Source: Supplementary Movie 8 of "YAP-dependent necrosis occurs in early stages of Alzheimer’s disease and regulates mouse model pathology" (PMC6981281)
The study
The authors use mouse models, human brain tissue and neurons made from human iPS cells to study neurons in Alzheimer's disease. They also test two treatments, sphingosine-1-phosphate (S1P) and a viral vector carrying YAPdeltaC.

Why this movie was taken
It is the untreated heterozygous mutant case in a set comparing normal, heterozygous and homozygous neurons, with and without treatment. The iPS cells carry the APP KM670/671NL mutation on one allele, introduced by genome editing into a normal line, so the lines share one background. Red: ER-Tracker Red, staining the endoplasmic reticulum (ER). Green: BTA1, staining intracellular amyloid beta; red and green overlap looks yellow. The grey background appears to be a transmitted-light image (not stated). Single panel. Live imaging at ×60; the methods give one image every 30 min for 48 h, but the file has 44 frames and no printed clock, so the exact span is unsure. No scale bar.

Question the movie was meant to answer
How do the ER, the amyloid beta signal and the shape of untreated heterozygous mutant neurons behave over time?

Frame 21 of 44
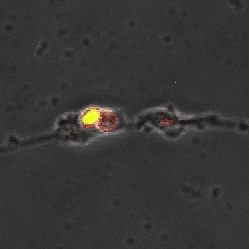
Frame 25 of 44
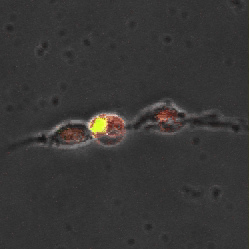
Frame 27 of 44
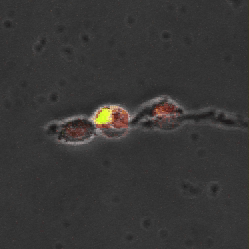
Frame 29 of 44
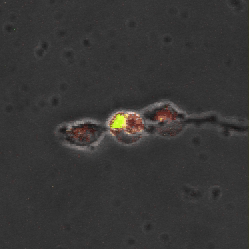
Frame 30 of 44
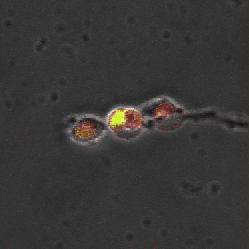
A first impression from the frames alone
Pale protrusions in all three neurons form on the same side of the chain. Seen in frames: the tapered neuron's bulge (20-21), the middle neuron's pale compartment (from 22) and the left neuron's brief protrusion (32) all appear on the same flank of the strand, although the cells carry very different BTA1 loads and the middle cell is almost spherical. Independent ballooning would be expected to choose a side at random in each cell. Inference: something shared may set the side, such as where the strand pulls on each cortex, the slight arch of the chain leaving the inner side slack, weaker adhesion along one flank, or medium flow. If so, mechanics would choose where a stressed neuron swells, while ER or amyloid stress decides whether it does. Three cells can agree by chance, and asymmetric optics could make one flank easier to see.

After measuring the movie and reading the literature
Two linked dying neurons balloon on one side
Two of three linked mutant neurons swell out a pale balloon on the same side of the thread that joins them, but the third does not, balloons in the paper's other movies point in other directions, and two cells would match by chance half the time.

The tests this claim needs, many chains scored blind, cutting a neurite or inhibiting myosin II, and 3D imaging, cannot be run on these files. What could be checked narrows it: the claim said three neurons balloon on one flank, and only two of three do.

The tapered neuron grows a pale dome on its lower flank from frames 19-20, which becomes an ER-Tracker-speckled compartment. Its lower reach from the ER centroid rises from about 15-20 px to 21-25 px while its upper reach changes little until frame 42. The middle neuron gains a pale crescent on the same flank from frames 21-22 that lasts to the end. The left neuron shows only a shifting 2-4 px bump and ends by shrinking and rounding. The tapered neuron also bears a small dark nodule on its upper flank, which the first reader left out. Drift, repeated frames and an uneven halo do not explain the two balloons. Circle fitting failed.

Two cells match by chance half of the time. One balloon on one side is the usual form: lower right in Movie 9, down in Movie 3, upper left in Movie 17, up in Movie 18, none seen in Movie 14. These differing directions argue against a fixed stage or optical axis. None of the five movies has two clearly ballooning cells in one chain, so the claim is untested outside this pair.

I tried one mechanical rule, that balloons form on the inner side of the bent strand. Both cells here fit, as does Movie 18; Movie 9 fits weakly, Movie 17 goes the other way and Movie 3 cannot be scored for it (a check and the sheets above). At best 4 of 6, made after looking, with offsets as small as 3-5 px: this does not beat chance. Cause and mechanism are therefore unseen.

The authors show this very sequence in Fig. 10b, with arrows on the middle neuron's lower balloon. Figs 6b, 6e, 6g, 8b, 10g and 10m show one-sided balloons in various directions. The passages and legends opened do not discuss side. The nearest outside paper, on Dictyostelium, already shows that cell shape can guide bleb sites.

Conclusion: two ordinary balloons, already published, share a flank in one pair of cells. Chance is the leading explanation and the mechanical reading remains untested.

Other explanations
1. Local shape or tension: balloon on the inner (chord) side of the bent strand (about 22%). Untested. Hand-read coordinates: before or at onset the tapered soma lay about 3-5 px above its neurite line and the middle cell about 9-15 px above its line; both ballooned downward. Counting all six balloons in the movies opened: 3 compatible (two here, Movie 18's middle cell), 1 weakly compatible (Movie 9), 1 against (Movie 17, outer side), 1 not scorable or against (Movie 3, balloon where a neurite was lost). At best 4 of 6 is no better than chance, and the rule was made after looking. The 3-5 px offset is near reading error.
2. Nucleus or organelle position (about 10%). For: Movie 9's balloon emerges at the dark nucleus-like void. Against: void and balloon are not aligned in Movies 3 and 17, and in Fig. 8b the balloon lies beside the NucRed nucleus without carrying it.
3. Free edge or weaker adhesion on one flank (about 5%). In Fig. 10m a neighbouring dome and the arrowed balloon both face the free upper edge of a clump, a lead only. Adhesion was not imaged.
4. Stage axis, flow or optics (about 3%). Against: directions differ among movies and the halo is near even. Flow in this one well is not excluded.

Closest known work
PMC6981281 (source, opened): same balloons, same sequence in Fig. 10b; side not scored. PMC5532237 (opened), nearest outside paper: in migrating Dictyostelium blebs favour concave membrane, and geometry alone predicts sites in rounded cells under stiff agarose but less well under 0.7% agarose. Same: shape can pick the site. Different: fast motility blebs, single cells, local membrane curvature rather than bend of a strand. PMC5341362 (opened at search words): ER expansion in TRIAD in Huntington's disease; no side in the passages returned. PMC5709380, PMC6056535 (abstracts only): weak cortex and tension in blebbing. Left as new: only the same-side match of two linked dying neurons, which is n = 1 pair. Searches found no direct match.

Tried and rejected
Left neuron as third example: rejected. Drift, repeated frames, one-sided halo: not supported. One absolute direction in all movies: rejected. Inner-side rule across movies: at best 4 of 6, not supported beyond chance. Movie 18 as an opposite-side pair: the bright cell's late swelling (frames 29-32) overlaps other cells and cannot be assigned. Automatic circle fit: failed. Not possible with these data: many-chain statistics, cutting a neurite, myosin II inhibition, 3D imaging.

